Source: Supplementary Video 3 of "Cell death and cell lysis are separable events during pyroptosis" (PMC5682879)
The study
The authors use time-lapse fluorescence microscopy of individual mouse bone marrow-derived macrophages to study the kinetics of pyroptosis, a gasdermin D-dependent programmed cell death. They trigger it with RodTox (anthrax protective antigen plus LFn-PrgJ), which activates the NAIP2/NLRC4 inflammasome and caspase-1, with or without the anti-lytic reagent glycine.

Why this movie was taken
It follows the shape and movement of one wild-type tdTomato-expressing macrophage in RodTox without added glycine; a companion movie has 5 mM glycine. Panels: merged (DIC with both fluorescence channels) top left, tdTomato (red, cytosolic protein) top right, Sytox Blue (blue, nucleic acid dye excluded by intact plasma membranes) bottom left; bottom right is empty. Words and arrows on the merged panel were added by the authors. Non-fluorescent neighbours may be caspase-1/11-deficient control cells, but this is not stated for this movie. Figure stills from it are 75 s apart; the movie's frame interval and scale are not clearly stated.

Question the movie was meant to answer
How do the cell's movement, shape, cytosolic tdTomato and membrane permeability to Sytox Blue change over time after RodTox, and how are any changes timed relative to one another?

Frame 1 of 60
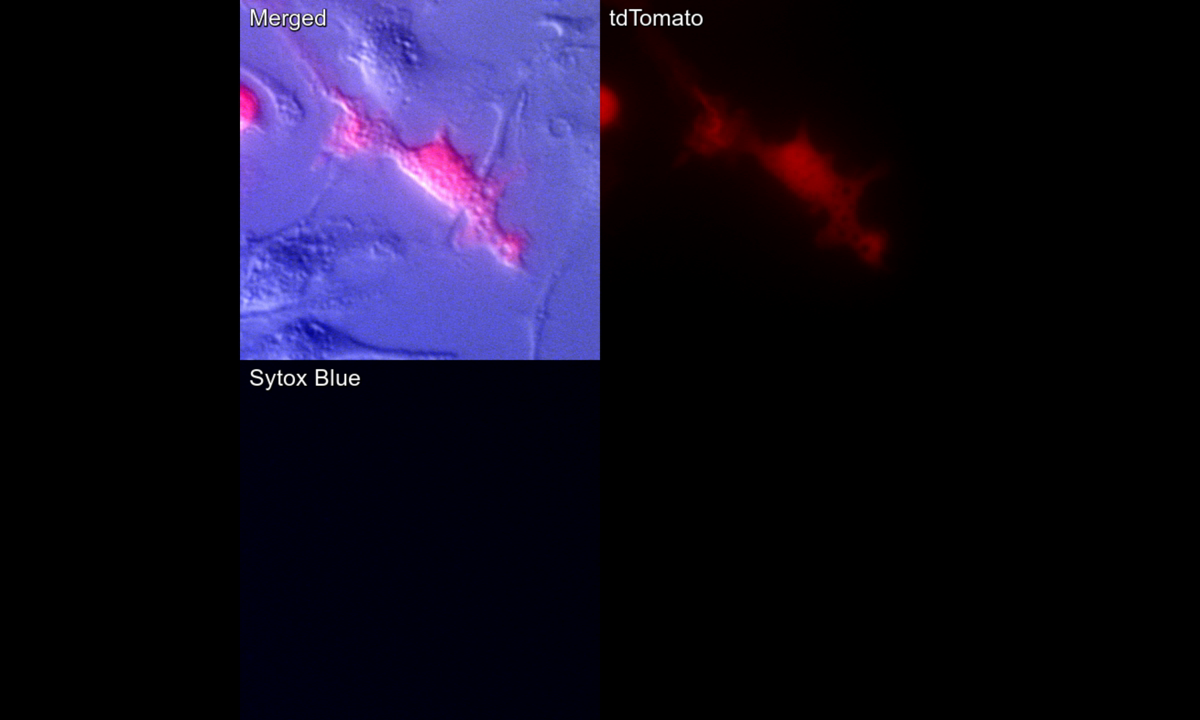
The macrophage at the centre is still sealed and living, spread on its substrate by an actin-supported cortex. Its body is drawn out between two ruffled ends, with fine processes reaching beyond them, the form of an adherent and probably motile cell, although one frame cannot show movement. tdTomato fills the cytosol out into these processes and is brightest over the thick cell body. Small round gaps toward one end are probably vacuoles or endosomes that exclude the protein. Sytox Blue gives no nuclear signal in this cell or its neighbours, so their plasma membranes still keep the dye out.

RodTox uses the anthrax protective antigen channel to carry the bacterial rod protein PrgJ into the cytosol. From other work, NAIP2 binds PrgJ and assembles NLRC4, which activates caspase-1; caspase-1 then cleaves gasdermin D, whose N-terminal fragment forms plasma membrane pores. None of these steps is visible here, and the cell may already be responding inside.

The two reporters test different aspects of failure: Sytox Blue entry reports permeability to a small dye, while tdTomato loss would report escape of a large protein. With no glycine to restrain lysis, their order relative to changes in shape and movement can be followed.

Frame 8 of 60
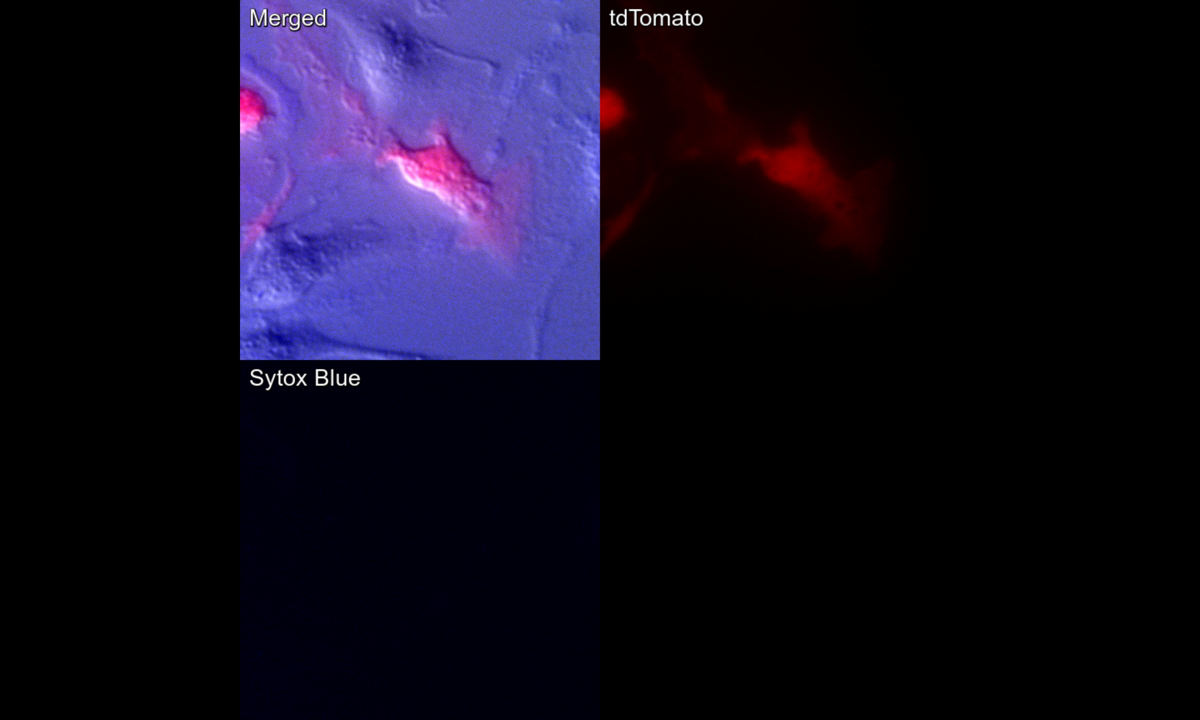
The macrophage is actively remodelling its edges, which confirms the motility that the first frame could only suggest, though its body stays near the same place. At the end with the most vacuole-like gaps, it first pulls in the knobbed tip and side process while the body becomes more compact. It then spreads a thin, fan-shaped lamella there, and the body lengthens again. At the opposite end, the thick ruffled region thins to a narrow stalk, one branch reaches out toward a neighbour, and a faint sheet then spreads around the stalk.

Such rapid exchange of protrusions probably reflects Rac- and Arp2/3-driven actin assembly, with myosin contraction drawing cytoplasm back, so the cell still has ATP and a working cortex. tdTomato fills the new extensions; its dimness there fits their thinness rather than leakage, since the body stays bright. Sytox Blue remains absent from the nucleus. Any inflammasome signalling under way has not yet produced detectable permeability or stopped movement.

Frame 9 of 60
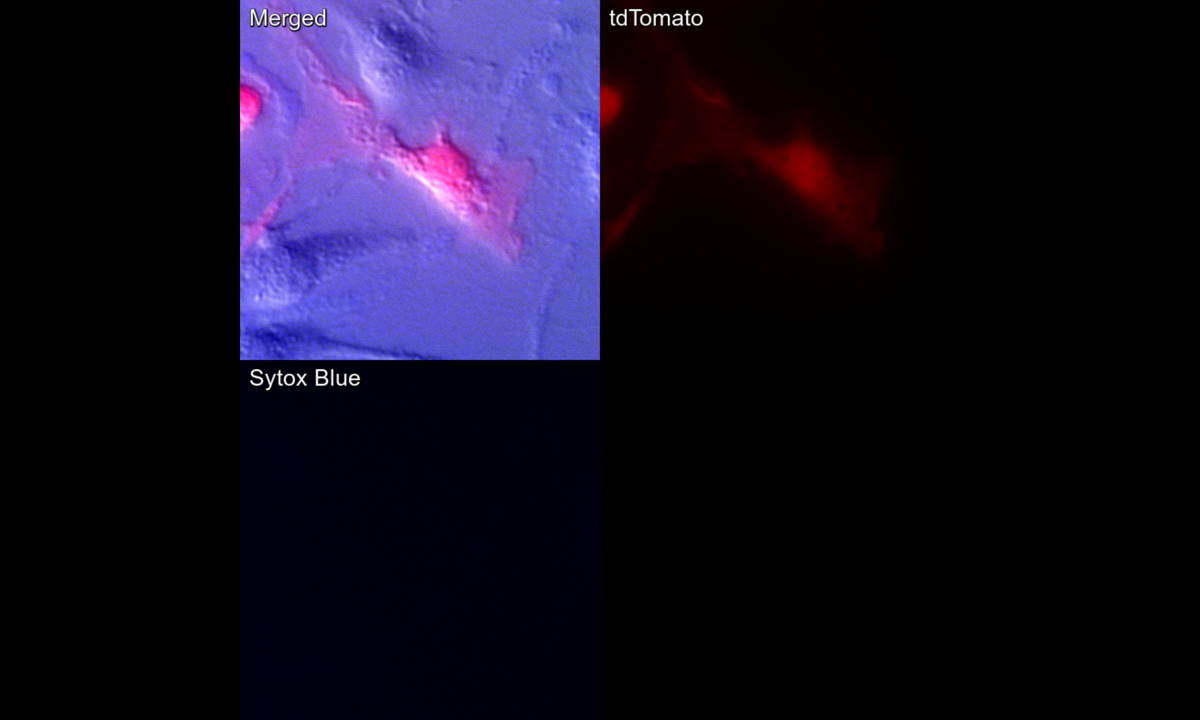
The macrophage is now spreading toward its neighbour, turning the narrow stalk and faint sheet at that end into a broad lamella continuous with the cell body. Granular, vesicle-rich cytoplasm fills the former neck and the base of the sheet, so organelles as well as soluble protein are probably moving into the new extension. A folded ridge along one margin looks like a ruffle. At the opposite end, the fan stops advancing and draws back slightly, and its edge thickens into ruffles, as when actin-driven protrusion loses adhesion and folds back.

The body looks flatter and its tdTomato somewhat dimmer while the sheet gains signal. This fits the same cytosol being shared over a wider, thinner cell better than leakage, although a small focus or exposure change could contribute. Sytox Blue still does not stain the nucleus. Spreading this vigorous implies working actin and ATP supply, with no sign yet of pyroptotic arrest.

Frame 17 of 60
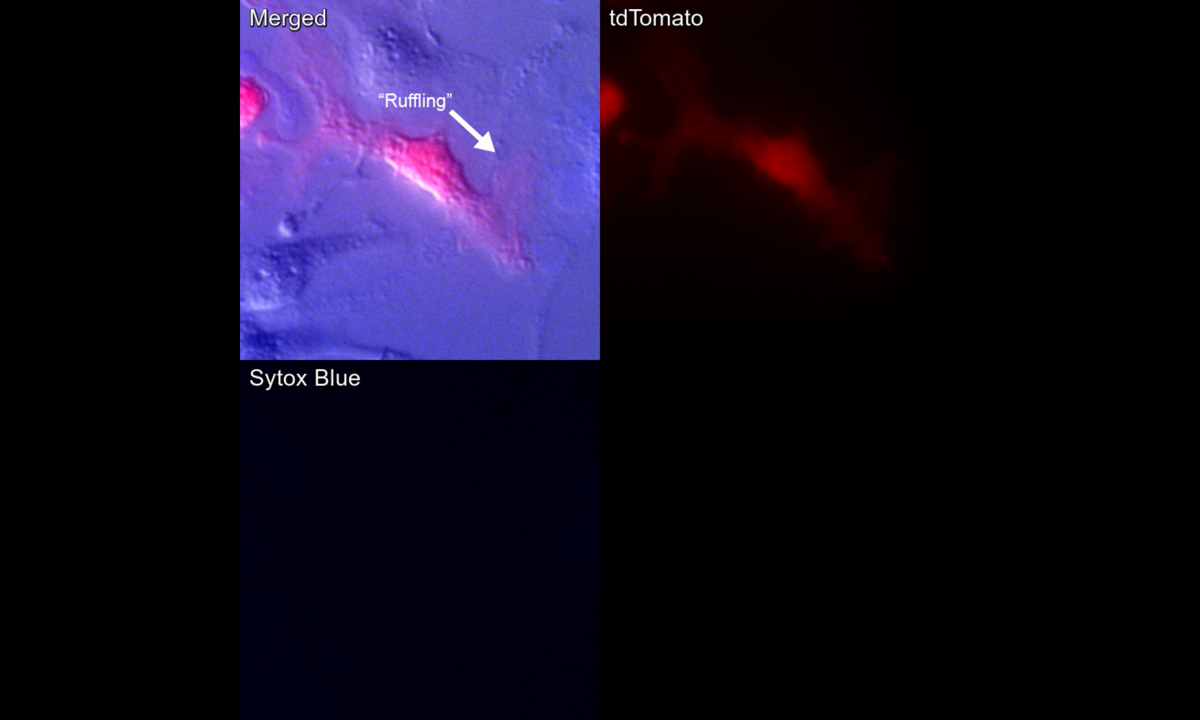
The macrophage keeps cycling its actin-driven edges without travelling, so RodTox has not yet stalled its cytoskeleton. The broad lamella it sent toward its neighbour does not last. The long side arm thins and withdraws, and granular, tdTomato-filled cytoplasm gathers into a thicker neck with shorter, blunt extensions. At the opposite end, the fan first collapses to a narrow tail with a small knob, then spreads again as a thin veil beside a folded tip. The authors mark this veil as "Ruffling".

Collapse followed by renewed spreading suggests that actin assembly and contraction are still being turned over, probably by Rac and Arp2/3 against myosin, which needs ATP. In other work, macrophages ruffle constitutively to sample fluid by macropinocytosis, so this need not be a response to the toxin.

The body retains strong tdTomato and its nucleus still excludes Sytox Blue. Ruffling therefore continues before any detectable permeability, giving a motile baseline against which a later arrest can be timed.

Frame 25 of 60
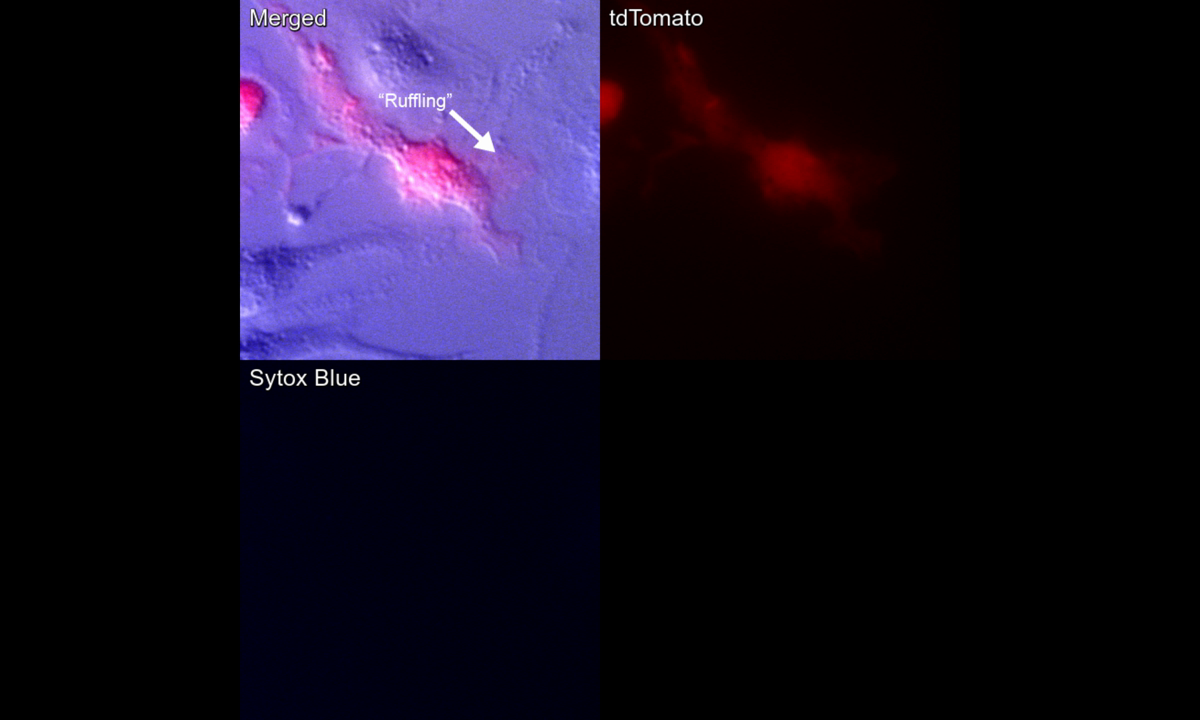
The macrophage is still shifting cytoplasm between its two ends, so its cytoskeleton and membrane remain functional. At the ruffled end, the thin veil first folds into thicker ridges and the tip gathers into a blunt lobe. Both then shrink back, leaving a narrow tail that sends out small forked processes beside a faint remaining veil. At the opposite end, the neck thins to a stalk feeding a distant, tdTomato-filled lobe, then refills with granular cytoplasm to form a thick arm, while the side branch thins.

The cell body becomes broader and more granular as the tail withdraws and develops a scalloped lower margin. Actomyosin contraction probably drives cytoplasm back into the body, with local actin assembly rebuilding the edges. Early osmotic swelling could also widen it, but the renewed extension argues against generalized rounding. The body retains tdTomato and Sytox Blue stays out of the nucleus, so neither reporter yet shows membrane failure.

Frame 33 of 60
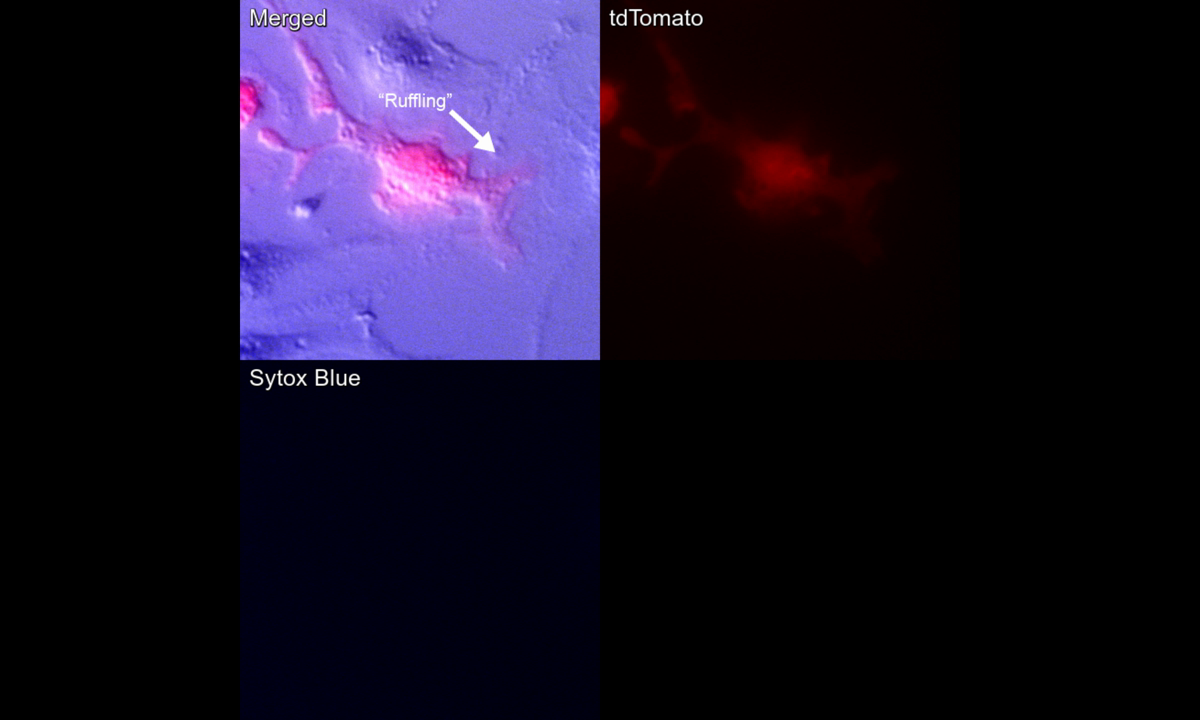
The macrophage is drawing cytoplasm out of its arms and into its body while still remodelling both ends, so contraction is gaining ground but movement has not arrested. The thick arm toward its neighbour thins to a beaded stalk. Its side branch briefly fans out into a small lamella, then narrows into a fork with a tdTomato-filled knob. At the ruffled end, the veil folds into a ridge, reopens as a two-pronged sheet, and thins again to slender prongs.

The body becomes wider and more compact, with a granular lower skirt and short points along its upper margin. These points may be retraction remnants or small new protrusions. Myosin-driven return of cytoplasm, with adhesions holding the tips, probably explains this shape; early water entry through gasdermin D pores could add to the widening but cannot be separated here. The body keeps tdTomato and the nucleus still excludes Sytox Blue, so any pores present have not yet admitted detectable dye.

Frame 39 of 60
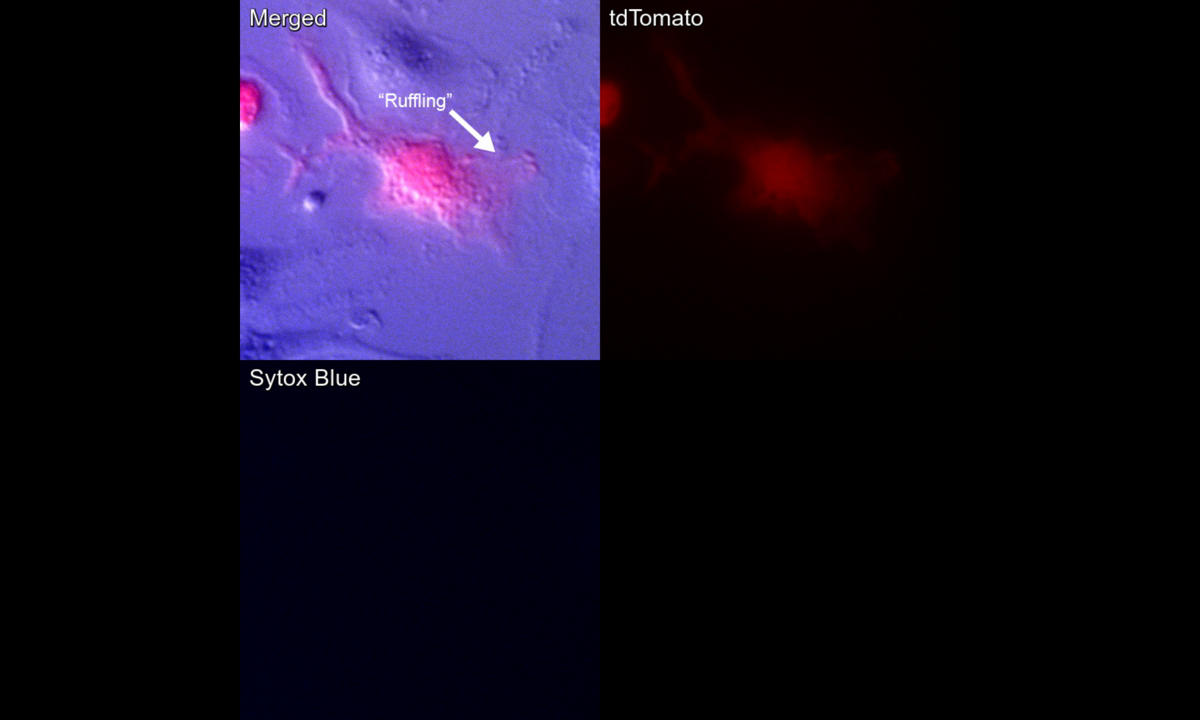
The macrophage is redirecting cytoplasm from its neighbour-facing arms into the ruffled end, so it still has working actin, adhesions and ATP supply. The long arm loses its swellings and becomes a slender strand, while the side branch loses its knob and thins. At the ruffled end, the two prongs persist as a thin veil fills the space between them. Granular, tdTomato-containing cytoplasm then advances into the veil's base, and its far tip curls into a small ruffle. This order suggests that branched actin pushes out the sheet before organelles and bulk cytoplasm follow.

The body's lower skirt draws in, briefly folds into a thick ridge and then flattens, so the compaction described last time was another reversible cycle rather than progressive rounding. tdTomato ends broader and somewhat dimmer over the body, which fits flattening better than leakage, though slight focus or exposure change may contribute. Sytox Blue still does not stain the nucleus, so motility continues with no detectable dye entry.

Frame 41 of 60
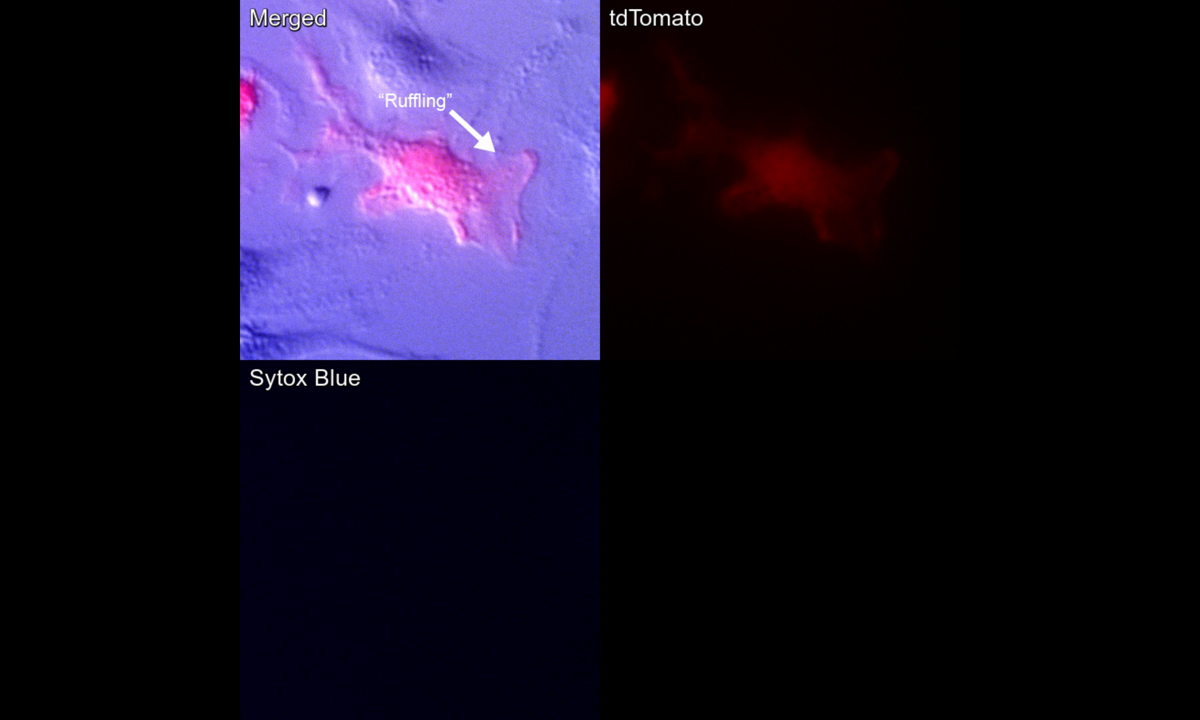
The macrophage completes the sheet it was building at the ruffled end and folds its margin, so actin-driven protrusion is still outpacing any arrest. The veil first opens into a broad, thin lamella as granular cytoplasm pulls back from its base. Its concave front then thickens into a raised rim between two corners, probably because the corners stay anchored while the unattached edge lifts and curls. tdTomato marks this rim faintly, consistent with cytosol in a fold.

The body's flat lower skirt retracts, leaving two blunt, tdTomato-filled lobes with a scooped margin between them. Local myosin contraction between adhesion sites would produce this shape; swelling alone would tend to round it. Granular cytoplasm also re-enters the base of the neighbour-facing arm, while the fork of its side branch fades, so the earlier flow toward the ruffled end was not one-way.

tdTomato remains concentrated in the body and Sytox Blue is still absent from the nucleus, giving no sign of lysis.

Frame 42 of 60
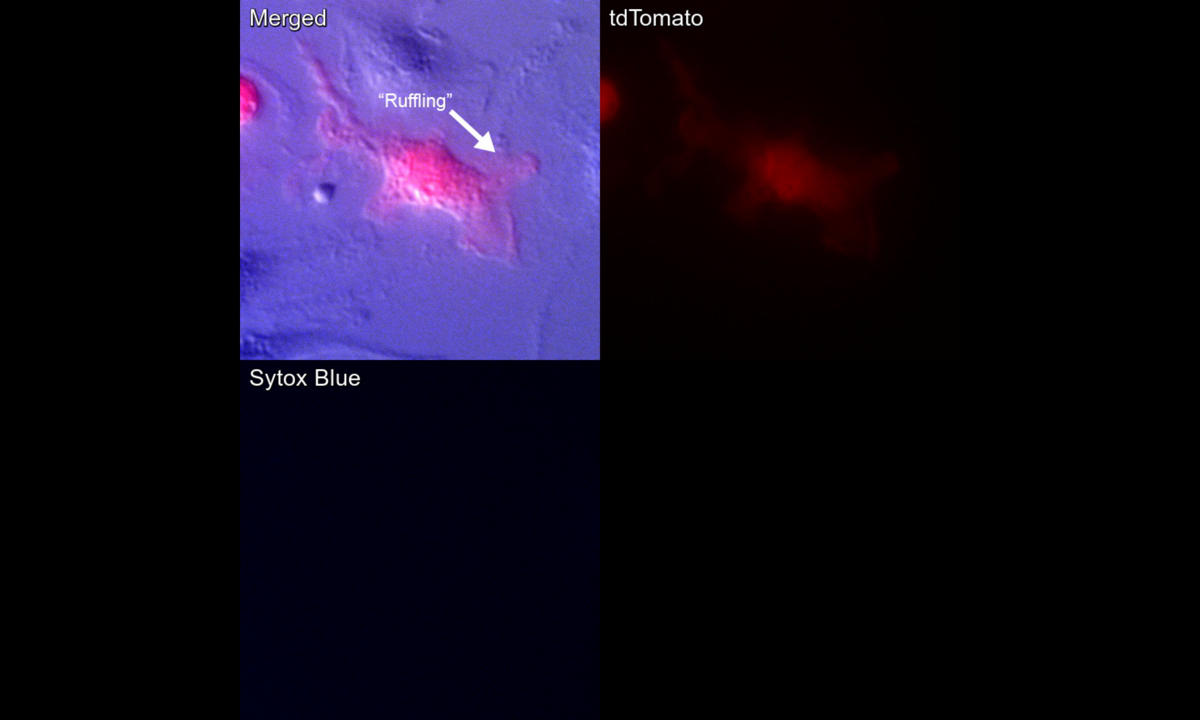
The macrophage is dismantling the sheet it had just built at the ruffled end, so its edge turnover continues. The raised rim between the two corners is gone and the front there has drawn back toward the body. One corner is left as a narrow, round-tipped lobe and the other as a broader lamella with a ridged outer margin. The corners lag behind the middle, which supports the idea that adhesions hold them while myosin pulls in the unanchored edge.

Along the lower margin, the two thick lobes flatten into thin sheets, and the side branch toward the neighbour fades further while a blunt lobe forms at its base. tdTomato is now more concentrated over the central body, as expected if cytoplasm drains inward.

Fewer thick folds remain, which could be a pause between cycles or the first slowing of ruffling; one interval cannot separate these. Sytox Blue still does not label the nucleus, and the body keeps its tdTomato, so no membrane rupture is evident.

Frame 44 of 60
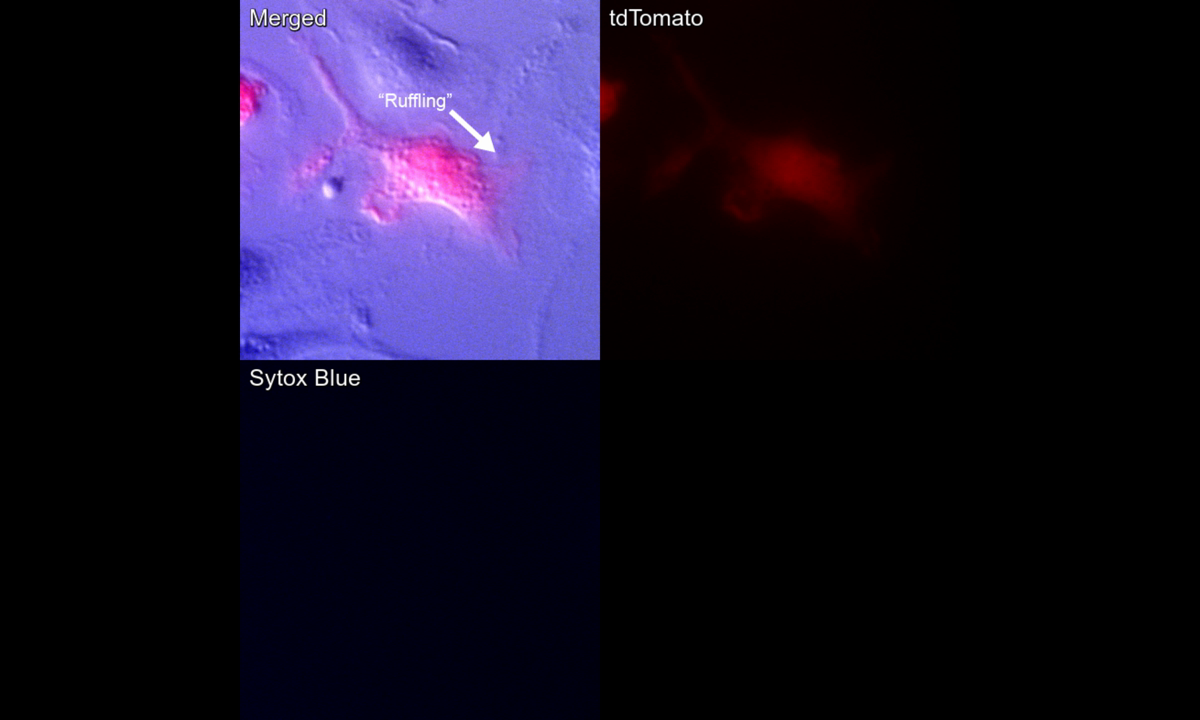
The macrophage is moving its ruffling to new sites while the marked end empties, so the sparse folds seen last time were a pause between cycles rather than the start of arrest. At the marked end, the round-tipped lobe first thins to a pointed sheet and then almost disappears, while the broader lamella narrows to a tail. A thick ridge rises along the upper margin of the body and quickly flattens. Along the lower margin, the thin sheet thickens and then curls into a cup-like fold with a tdTomato-filled rim. This shape could be a macropinocytic cup, but closure or uptake is not visible.

Granular cytoplasm also leaves the blunt lobe on the neighbour-facing arm and refills the faded side branch, now joined by only a thin neck. Local actin assembly with myosin-driven flow probably explains both changes.

The body keeps its tdTomato and the nucleus still excludes Sytox Blue, so there is no detectable dye entry or lysis.

